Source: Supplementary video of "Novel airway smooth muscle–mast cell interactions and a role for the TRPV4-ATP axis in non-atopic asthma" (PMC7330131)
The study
The authors use guinea pigs, isolated airway tissue and cultured human cells to test how the ion channel TRPV4 affects airway smooth muscle, and whether mast cells are involved.

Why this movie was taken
It shows primary human airway smooth muscle cells from donor tissue cultured together with primary human lung mast cells and given the TRPV4 agonist GSK1016790A (100 nM in the matching figure; not stated for the video). It is a single greyscale panel of time-lapse ptychography, a label-free method using a low-intensity 635 nm laser. There is no dye or fluorescent marker; grey level reflects how the cells absorb, scatter or delay light, and the authors use optical density as a surrogate readout of contractile state. Nothing in the frames is labelled. Frame interval, duration, scale and the moment of agonist addition are not given, so it is unsure whether any frames precede it.

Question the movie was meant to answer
Do the smooth muscle cells change in shape or optical density when the agonist is given with mast cells present, and if so how?

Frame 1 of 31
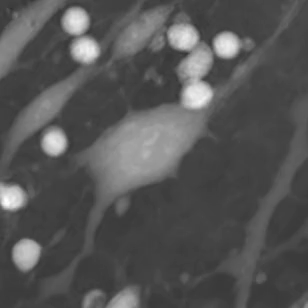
The airway smooth muscle cells lie spread and anchored to the dish, most of them long and spindle-shaped, while the lung mast cells sit among them as compact spheres. No stain is present: the mast cells look densest probably because they are thick and packed with granules, whereas the flattened muscle cells delay the light less. The large central muscle cell has a broad body, probable nucleoli and long tapering ends, and a mast cell sits against its upper margin. That closeness matters because mediators need only diffuse a short way between the two cell types.

In smooth muscle generally, rising calcium activates myosin light-chain kinase, and myosin pulls on actin anchored at adhesions, so a contracting cell should shorten, thicken and become optically denser. TRPV4 admits calcium, so its agonist could act on the muscle directly, or make one cell type release signals to the other; mast cells can supply constrictors such as histamine and cysteinyl leukotrienes.

For now the muscle cells keep their extended attachments. The central cell's thicker body and small marginal spikes could mean existing tension or partial retraction, but could equally be its ordinary shape. One frame cannot separate these, nor show whether agonist is already present.

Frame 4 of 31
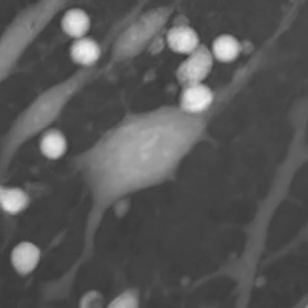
The muscle cells are holding their length and shape, so there is no visible contraction yet. The central cell keeps its broad body, marginal spikes and long lower tail, and its optical density is not clearly different. Its small displacement is shared by every neighbour, so it reflects field drift rather than pulling. Any tension its myosin generates is still balanced by its adhesions, or the agonist has not arrived or taken effect.

The clearest activity belongs to one mast cell at the edge of the field: a faint, ruffled veil beside it changes shape and reaches farther into the cell-free space, while the cell body becomes more tapered. This is probably a thin, actin-driven membrane protrusion probing the surface, although loosely attached material cannot be excluded. Such ruffling can occur in resting or activated mast cells, so it does not show TRPV4 signalling. The other mast cells remain compact and dense, with no obvious degranulation, though mediator release could go unseen without a label.

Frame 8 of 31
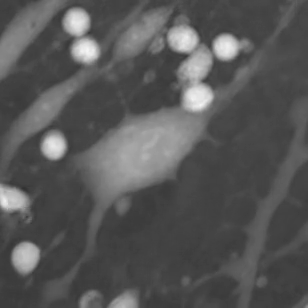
The cell at the field's edge keeps remodelling its membrane, while the muscle cells still show no contraction. Its thin veil, first extended toward the central muscle cell, folds back and is replaced by new folds that appear progressively lower along the same margin, ending as a small crumpled tuft. The dense body meanwhile stretches out. Because the folds stay joined to a body that deforms with them, this now looks more like active ruffling than loose debris. Actin probably assembles at one stretch of membrane and collapses at another. The dark pits in the tuft could be fluid pockets between folds, but could also be reconstruction error, so they are not evidence of degranulation.

Most other round cells stay smooth and compact, although all share the same medium, which argues against a general agonist response. One exception is the paler cell in the stack above the central muscle cell: its lower margin is already pitted, with a small loose body resting against it, so vacuoles, ruffles or clinging debris are all possible. The edge cell may be a motile mast cell or possibly a contaminating macrophage. The central muscle cell keeps its outline, tail and density, so its adhesions still hold its length.

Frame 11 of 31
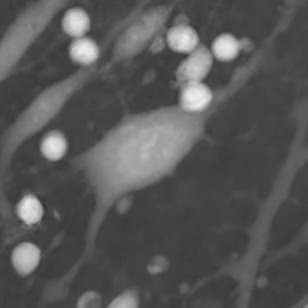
The cell at the field's edge has moved wholly into view, which supports the idea that its ruffling margin was a leading edge. The tuft first becomes a flap, then the dense body advances beyond its old margin, and finally it rounds up with a ragged fringe. Probably actin pushed the front forward while myosin pulled in the rear, although partial detachment and rolling cannot be excluded. A small fleck beside it looks separate from frame 10, perhaps a shed membrane fragment or the tip of a fold too thin to see. Compact neighbours stay put, which argues against strong flow, and migration alone does not show TRPV4 activation.

The central muscle cell is starting to change. Its lower corner loses its point by frame 11, as if a minor adhesion is letting go under tension, and its interior becomes a few per cent denser while the compact mast cells do not. The right-hand spike and long tail still hold and the footprint has hardly shrunk, so this could be the first sign of thickening rather than established contraction. A small body newly in the cell-free space probably settled from the medium.

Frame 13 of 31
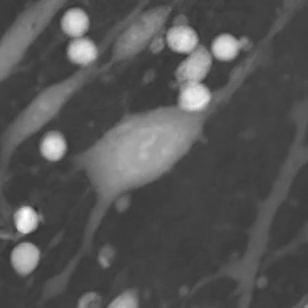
The central muscle cell draws in its thin margins while keeping its main attachments. Its lower corner is now smooth, its lower left flank has moved inward, and the right-hand spike shortens. Its projected area is about 4% below the opening frames, and its centre gains density relative to its rim, as expected if the same contents are gathered into a slightly thicker body. This fits a modest rise in myosin tension that minor adhesions cannot resist, although spontaneous retraction of thin margins would look the same. The upper process also looks slimmer.

The motile cell pulls itself into a compact ball while it moves away from the central muscle cell, toward the mast cell below. Its outline becomes smaller and its optical density rises, as expected if cortical myosin gathers its contents. A short projection now joins it on the side where the fleck lay, so the fleck was more likely the tip of a thin fold than a shed fragment. On its opposite, lower side a faint patch sharpens into a veil reaching the field's edge, probably a new protrusion as its polarity shifts. The small body in the cell-free space shifts quickly toward the tail, then slows, while attached cells stay put, so it is probably loosely held debris.

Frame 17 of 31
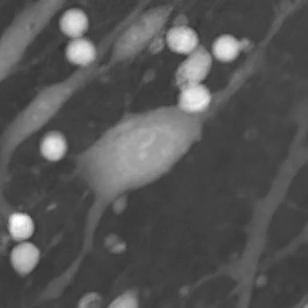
The motile cell follows its newest protrusion: the lower veil brightens and crumples, then fades to a patch at the field's edge, while the dense body shifts that way until it nearly touches the mast cell below. Actin probably extended that front and myosin drew the body after it, so polarity did reverse, though weak attachment and passive sliding remain possible.

The fleck on the cell's trailing side comes free, turns and moves steadily away. The earlier reading as a fold tip still joined to the body therefore no longer holds: it is either membrane torn off as the rear let go, or debris that had stuck there. It does not show degranulation, and most other mast cells stay smooth and compact.

The central muscle cell's right-hand spike withdraws to a stub by frame 14, and a thin streak sharpens beside its lower left margin, perhaps a retraction fibre. The cell then holds its new shape: its area stays about 4% below the opening frames and its body a few per cent denser, with no further rise. Small adhesions have probably yielded while the main ends bear the load, so a weak contraction is plausible, though its cause is not shown.

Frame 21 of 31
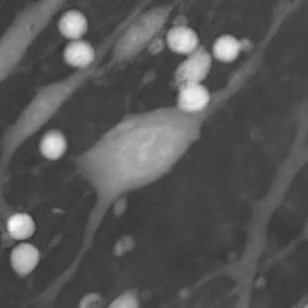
The motile cell has stalled beside the mast cell below it and relaxes from a squarish ball into a smoother, slightly broader one, mostly by frame 19. Its densest contents end up on the side facing the field's edge, where a faint patch persists. Its cortex has probably eased its squeeze and let the nucleus or granules shift, with a weak front still attached there, though uneven phase reconstruction could exaggerate the asymmetry.

The fleck keeps tumbling but now drifts back and forth, so it is probably a loose fragment jostled by the medium. The two-lobed body likewise shifts away from the muscle tail, then rotates nearly in place, as debris would.

The central muscle cell's tail looks straighter and the broad fan at its foot narrows, which fits continuing tension against a holding adhesion. Its body keeps the slightly smaller, denser form reached by frame 13 rather than relaxing back, so the change is sustained, but gross shortening is absent. Most other mast cells remain compact, without visible degranulation.

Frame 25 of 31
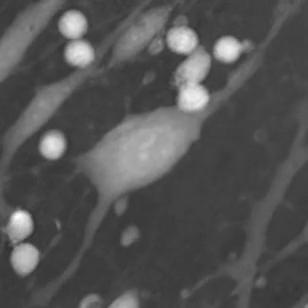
The motile cell ends its stall and breaks symmetry again, now along an axis running toward the mast cell below. The patch at the field's edge brightens first, the body then bulges on that lower side, and by frame 25 a ragged fringe reaches the neighbour while the densest contents lie at the opposite end. Actin is probably spreading a thin front and myosin squeezing the thicker rear, so the weak front at the edge was renewed. The body has hardly advanced, so this is reshaping more than travel; contact with the neighbour may guide it, but chance probing fits equally. The fringe grows from the margin without visible granule discharge, so it is not evidence of degranulation.

The central muscle cell does not shorten visibly, but it thickens a little further: its area is now about 5% below the opening frames and its body about 5–7% denser. The foot of its tail looks slightly broader, which suggests ordinary edge remodelling there rather than progressive slimming under tension. Most other mast cells remain compact, so any response to the agonist is not shared visibly by the round cells.

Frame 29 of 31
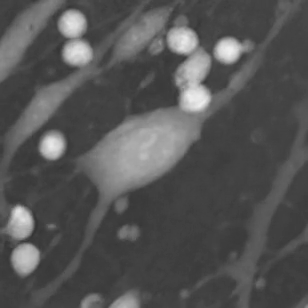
The motile cell abandons its probe toward the mast cell below and puts its effort into a front at the field's edge. The ragged fringe is gone by frame 26, leaving a smooth oval. The edge patch then brightens, and by frame 29 a tapered process joins it to the body, whose upper flank has become concave while dense contents stay at the narrowed upper pole. Actin probably sustains the anchored front while cortical myosin pinches the flank, though passive stretching against that attachment could look similar. The quick loss of the fringe favours chance probing over guidance by contact, and the body again barely travels.

The central muscle cell keeps its anchored ends but continues a slow, slight thickening: its area is about 6% below the opening frames, and density is increasingly concentrated in its centre relative to its rim. This fits weak contraction against firm adhesions. The mast cell on its upper margin shifts slightly along a stationary muscle edge, suggesting loose attachment rather than pulling. The paler cell above it has a pitted margin that rearranges, perhaps ruffles or vacuoles, but this is not proof of degranulation.

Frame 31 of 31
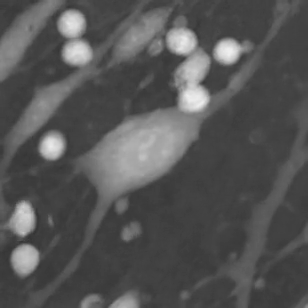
The motile cell draws away from the mast cell below, leaving a clear gap, and shifts slightly inward from the field's edge while its process still reaches that edge. Its body narrows over both steps and its dense contents look less confined to the upper pole. Cortical myosin is probably squeezing the body away from an adhesion that still holds. The process therefore now behaves more like a tether or trailing tail than an advancing front, though the body could also be swinging passively on it.

The paler round cell's margin stays pitted, with a faint granular fringe outside it in frame 31, which could be ruffling, blebbing, clinging debris or granule release; without a marker these cannot be separated.

The central muscle cell ends the movie with its length nearly kept but a smaller, thicker body: about 7% less area than in the opening frames, about 5–9% more density depending on the background used, and a steeper rise from rim to centre. Its total optical signal changes much less, so its contents have mainly been gathered rather than added. This is what a weak contraction against firm end adhesions would produce, but agonist timing is unknown, so it cannot be assigned to TRPV4.

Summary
Airway smooth muscle generates force when calcium activates myosin, and its adhesions decide whether that force shortens the cell or only tenses it. TRPV4 can supply calcium to muscle directly (PMC10976253), and other work describes a relay: muscle releases ATP, which drives mast cells to release constrictor leukotrienes (PMC13026590). No real times are given, so I use frames. In frames 1–9 the central muscle cell is broad and spiky, with a bent tail. Between frames 10 and 14 it loses its lower corner, draws in its lower left flank and withdraws its right-hand spike, and its body becomes slightly smaller and denser. It holds that form to about frame 21 while its tail straightens and the fan at its foot narrows, then thickens slowly to frame 31. Both ends stay anchored. Meanwhile, a motile round cell ruffles (frame 8), moves beside a mast cell (17), extends a fringe (25), then narrows and withdraws on a tether (31). Most other round cells stay smooth and compact.

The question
Yes for the central cell, modestly. Compared with frames 2–9, its projected area is about 4% lower by frames 12–13 and 7% lower by frames 30–31. Its body is about 5–9% denser at the end, depending on the background used, and its centre-to-rim density difference is about a fifth greater. Its total signal rises only about 4%. Phase delay tracks dry mass (PMC12523982), so the cell has probably gathered much the same contents into a thicker body. This fits weak contraction against firm end adhesions; length falls only about 2%. Neighbouring muscle cells keep their area within about 3%, and their density rises by no more than about 5%, so part of the density change could be background drift; area and rim-to-centre contrast are the stronger evidence. The movie cannot attribute the change to GSK1016790A or mast cells, because agonist timing is unknown, one cell carries the result, and there is no vehicle, antagonist or muscle-only comparison.

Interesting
First, the central muscle cell loses side spikes while keeping its main ends, and its thickening comes in two phases (frames 10–14, then about 22–31). Minor adhesions may yield as tension aligns along the long axis, though ordinary edge remodelling is possible. I am fairly sure of the shape change, less of its cause. Traction force microscopy with labelled paxillin, with and without a TRPV4 blocker, would test it.

Second, one round cell repeatedly repolarises while most neighbours hardly move (frames 8, 17, 25, 31). It could be an unusually motile mast cell or a contaminating macrophage. I am confident of the motility, not the identity. Staining for KIT and tryptase afterwards, and comparing motility before and after agonist, would help.

Third, the paler cell above the central muscle cell has a pitted, granular margin, visible from about frame 5 and shifting to the end, with a small loose body against it early on. This could be piecemeal granule release, blebbing, early death or clinging debris; my confidence is low. Avidin or a CD63 reporter, a viability dye and histamine assays would separate these.

